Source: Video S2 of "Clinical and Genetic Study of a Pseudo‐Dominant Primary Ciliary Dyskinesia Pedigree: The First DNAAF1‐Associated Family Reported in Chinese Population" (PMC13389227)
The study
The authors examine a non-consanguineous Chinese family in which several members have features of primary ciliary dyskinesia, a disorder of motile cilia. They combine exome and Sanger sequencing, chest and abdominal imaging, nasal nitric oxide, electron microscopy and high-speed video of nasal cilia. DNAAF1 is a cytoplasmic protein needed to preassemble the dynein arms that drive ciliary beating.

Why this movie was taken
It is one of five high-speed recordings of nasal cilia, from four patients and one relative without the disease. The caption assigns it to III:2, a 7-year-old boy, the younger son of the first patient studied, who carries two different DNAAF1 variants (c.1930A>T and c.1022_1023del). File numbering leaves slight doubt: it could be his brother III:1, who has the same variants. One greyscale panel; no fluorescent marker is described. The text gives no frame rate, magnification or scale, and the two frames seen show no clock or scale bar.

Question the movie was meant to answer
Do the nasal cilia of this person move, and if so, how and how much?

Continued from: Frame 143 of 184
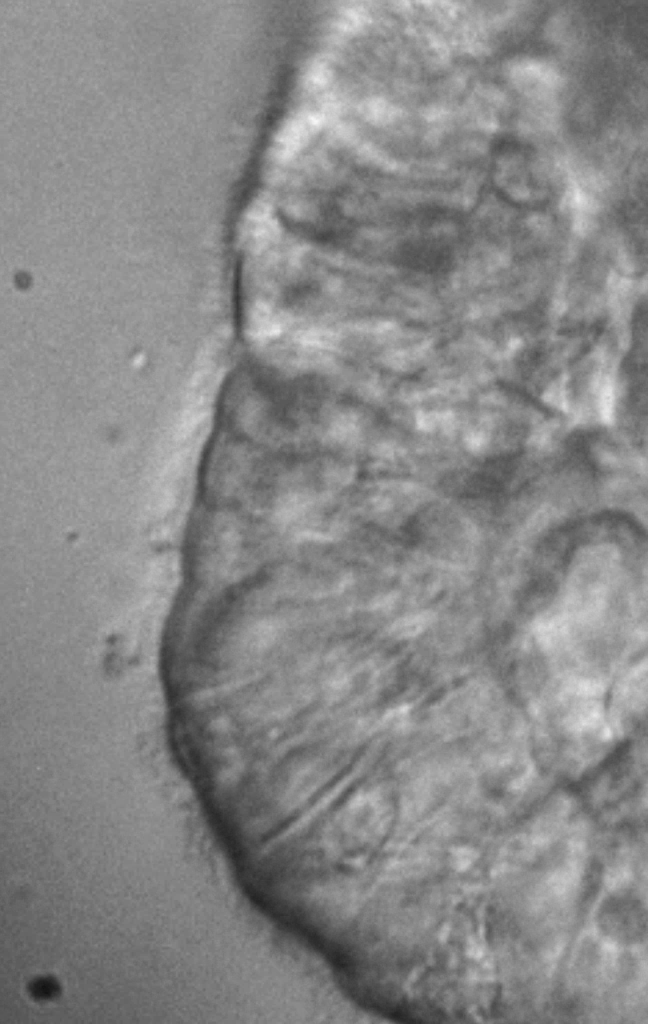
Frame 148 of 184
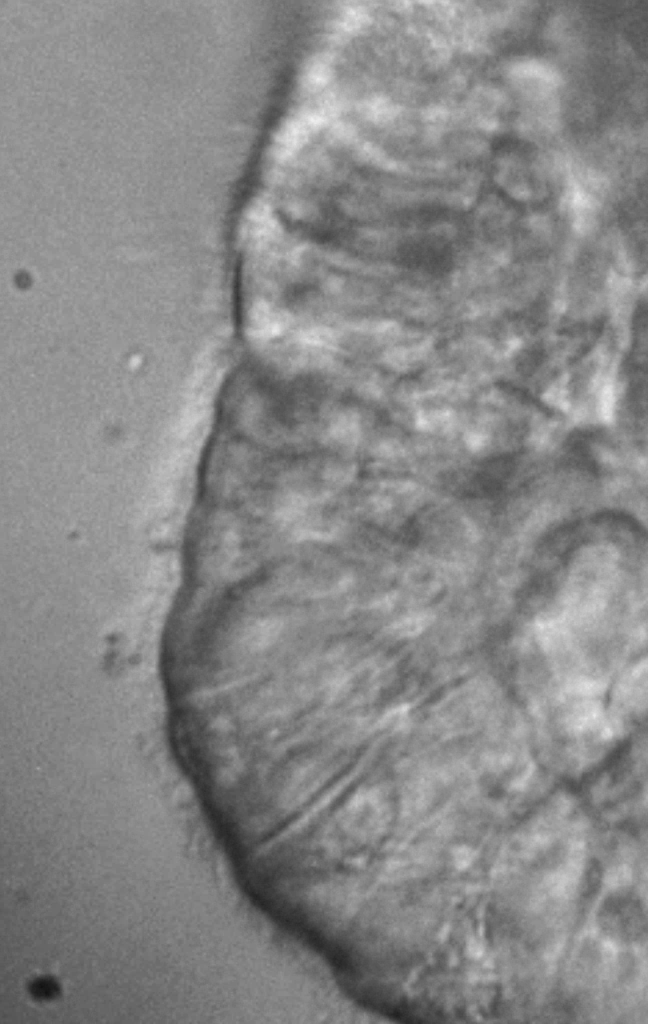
The cilia remain motionless: the pale fringe keeps its lean and length through every step, the strand across it stays at the same angle to the cell surface, and the projections on neighbouring cells do not swing. The larger clump keeps its place and shape.

The fluid again shows no shared transport. The bright particle edges slightly away from the epithelium in small steps. The grey one shifts by a similar amount, but along the border and slightly toward the cells, and the tiny one barely moves while losing a little contrast. Neighbours parting in this way are what thermal motion would give, since ciliary strokes should carry them together along the surface. Too little working dynein still fits best, with ATP loss not excluded.

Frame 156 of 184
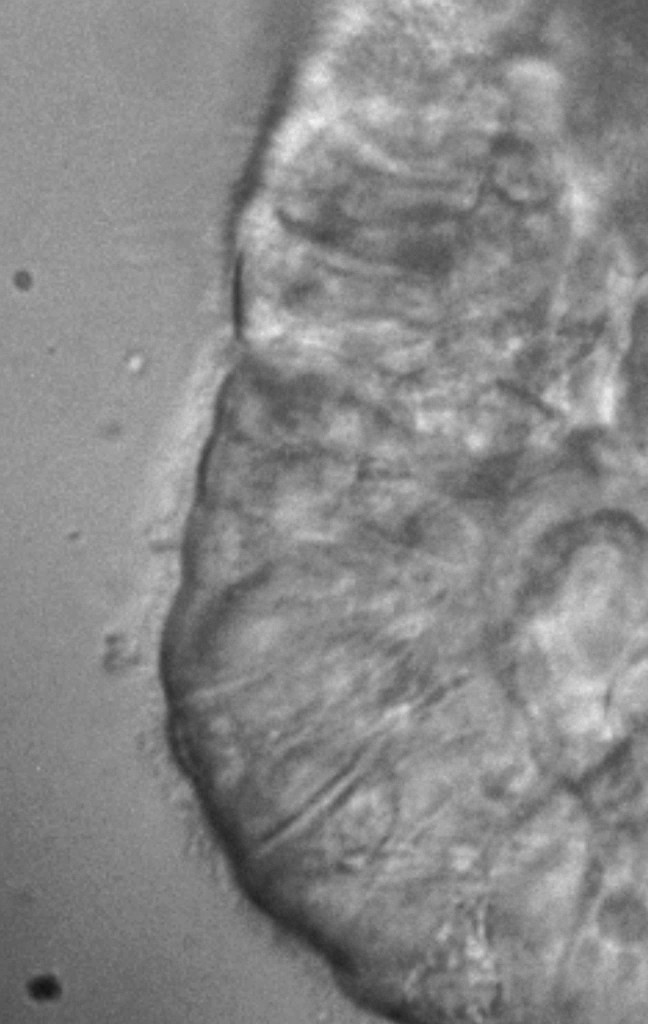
The cilia remain motionless: the pale fringe keeps its lean and length, the strand across it holds its angle, and the projections on the cells nearby do not swing. The larger clump keeps its place and shape, so it is not being worked by cilia beneath it.

The fluid offers an extra tracer. A tiny dark particle well outward of the bright one gains contrast while hardly moving sideways. It probably drifted into the focal plane rather than being carried in along the surface, and it is probably the one that faded and returned near there in earlier notes. The bright particle and the grey one make only tiny shifts, so there is still no sign of ciliary transport. Too little working dynein still fits best, with ATP loss not excluded.

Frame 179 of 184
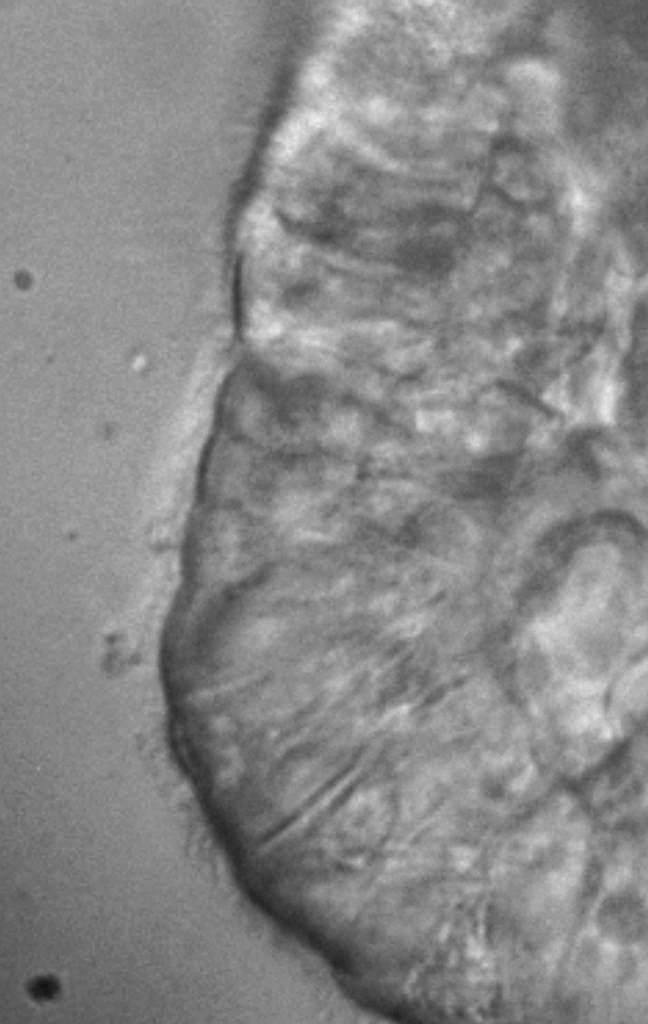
The cilia remain motionless across this longer gap, all of it new frames: the pale fringe keeps its lean and length, the strand across it holds its angle, and the projections on the neighbouring cells keep their orientation. The larger clump keeps its place and shape, so it too shows no sign of being pushed.

The free particles part ways. The bright one stays close to its place and then steps slightly toward the epithelium, the grey one ends slightly farther out, and the tiny dark one level with the bright one creeps a short way along the border. A fainter speck farther out, beside the upper cells, comes and goes near the limit of visibility. The tiny particle's steady creep could be a weak local current, but its neighbours do not share it, so thermal motion remains likelier than ciliary pumping. Axonemes with too little working dynein still fit best, with ATP loss not excluded.

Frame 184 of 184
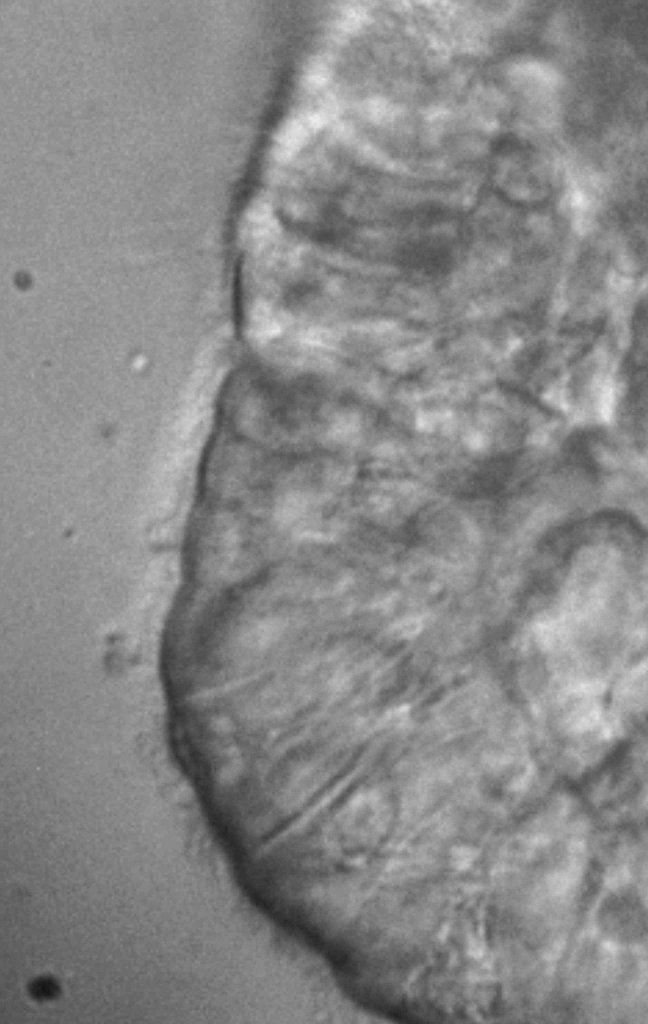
The cilia stay motionless to the end of the recording: the pale fringe keeps its lean and length, the strand across it holds its angle, and the projections on neighbouring cells do not swing. The larger clump keeps its place and shape.

The tiny dark particle outward of the strand edges slightly away from the epithelium, and a fainter speck level with the bright one shifts slightly outward too, but the bright and grey particles nearer the cells barely move. Ciliary pumping should move the nearest fluid most, so thermal motion remains likelier.

The movie's answer is therefore that this patch of epithelium has made cilia, but they show no visible beat and no measurable transport. A rhythmic sway of even about one-fiftieth of the fringe's height would have stood out there and on the lower projections, and roughly twice that on the fainter upper ones. That fits axonemes lacking working dynein because DNAAF1-dependent assembly failed; in other patients with DNAAF1 mutations, nasal cilia were also completely static and lacked dynein arms (PMC5886296). The movie cannot show which arms are missing, exclude ATP loss or a still smaller tremor, or speak for the rest of the airway; electron microscopy would show which arms are there.

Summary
Nasal ciliated cells move mucus by beating. Axonemal dynein arms spend ATP to slide neighbouring doublets, the cilium turns that sliding into a bend, and coordinated bends push fluid along the surface. DNAAF1 helps assemble those arms in the cytoplasm. Times here are frame numbers only, because no frame rate is given. The recording repeats held images (frames 1–15 and most of 34–94), so its 184 frames contain about 125 distinct views; the continuous evidence lies in frames 16–34 and 95–184.

From frame 1, the columnar cells carry a pale ciliary fringe along the middle of the apical border, with finer projections on the cells to either side, so ciliogenesis has occurred. Through frame 184, the fringe keeps its lean and length and no projection swings. A strand across the fringe holds its angle, and a clump at its edge keeps its place and shape; apparent changes in the clump's outline from frame to frame are no larger than image noise.

Free particles jiggle or pass through focus. Between frames 1 and 28 the bright, grey and one tiny particle shift the same way along the border, by about a tenth to a fifth of the fringe's height. Afterwards they part: by frame 184 the bright one has almost returned, the grey one has not, and the tiny ones have moved the other way. Their spread grows roughly as diffusion would make it, with little correlation between neighbours. The cell bodies show no visible breakdown.

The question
The movie answers clearly for this patch: the cilia show no visible beat. Variation over time in the fringe is the same as in empty fluid. In the recording of the unaffected husband (II:1), the fringe instead varies strongly and repeats about every five to six frames, and in relative II:2 two short patches move against a still border. Neither pattern occurs here.

"How much" can be given as a limit relative to the cilia: a rhythmic sway of about one-fiftieth of the fringe's height would have been noticed there and on the lower projections, and about twice that on the fainter upper ones. Without frame rate or scale, no beat frequency in hertz and no amplitude in micrometres can be given, and a smaller tremor cannot be excluded. Nor can the movie speak for the whole airway. Failed dynein-arm assembly is a likely cause, since static nasal cilia lacking dynein arms are reported in other DNAAF1 patients (PMC5886296), but the movie does not show it. ATP loss would look similar, and sampling damage, inflammation or infection can also disturb cilia secondarily; regrowing cilia in culture helps to tell these apart (PMC3934921).

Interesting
1. The passive cilia in the middle fringe share a lean. This could reflect aligned basal bodies despite absent beating, or simply matting by mucus. I am unsure; staining basal feet and measuring their alignment would separate these, and rinsing would test matting.

2. One short stretch of apical border looks almost bare in single frames beside well-ciliated cells, but combining many frames brings out short, fine projections on it. It may carry short or sparse cilia, or microvilli, or cilia out of focus. A focal series, then acetylated tubulin and secretory-cell staining, would tell.

3. The clump and strand stay fixed throughout, the strand's position varying by less than about a hundredth of the fringe's height. They may be mucus or debris that still cilia fail to clear, or cilia stuck together. Attachment is fairly certain, identity is not. Mucin staining and gentle washing would test this, and adding ATP to permeabilised cilia would show whether their motors can work.

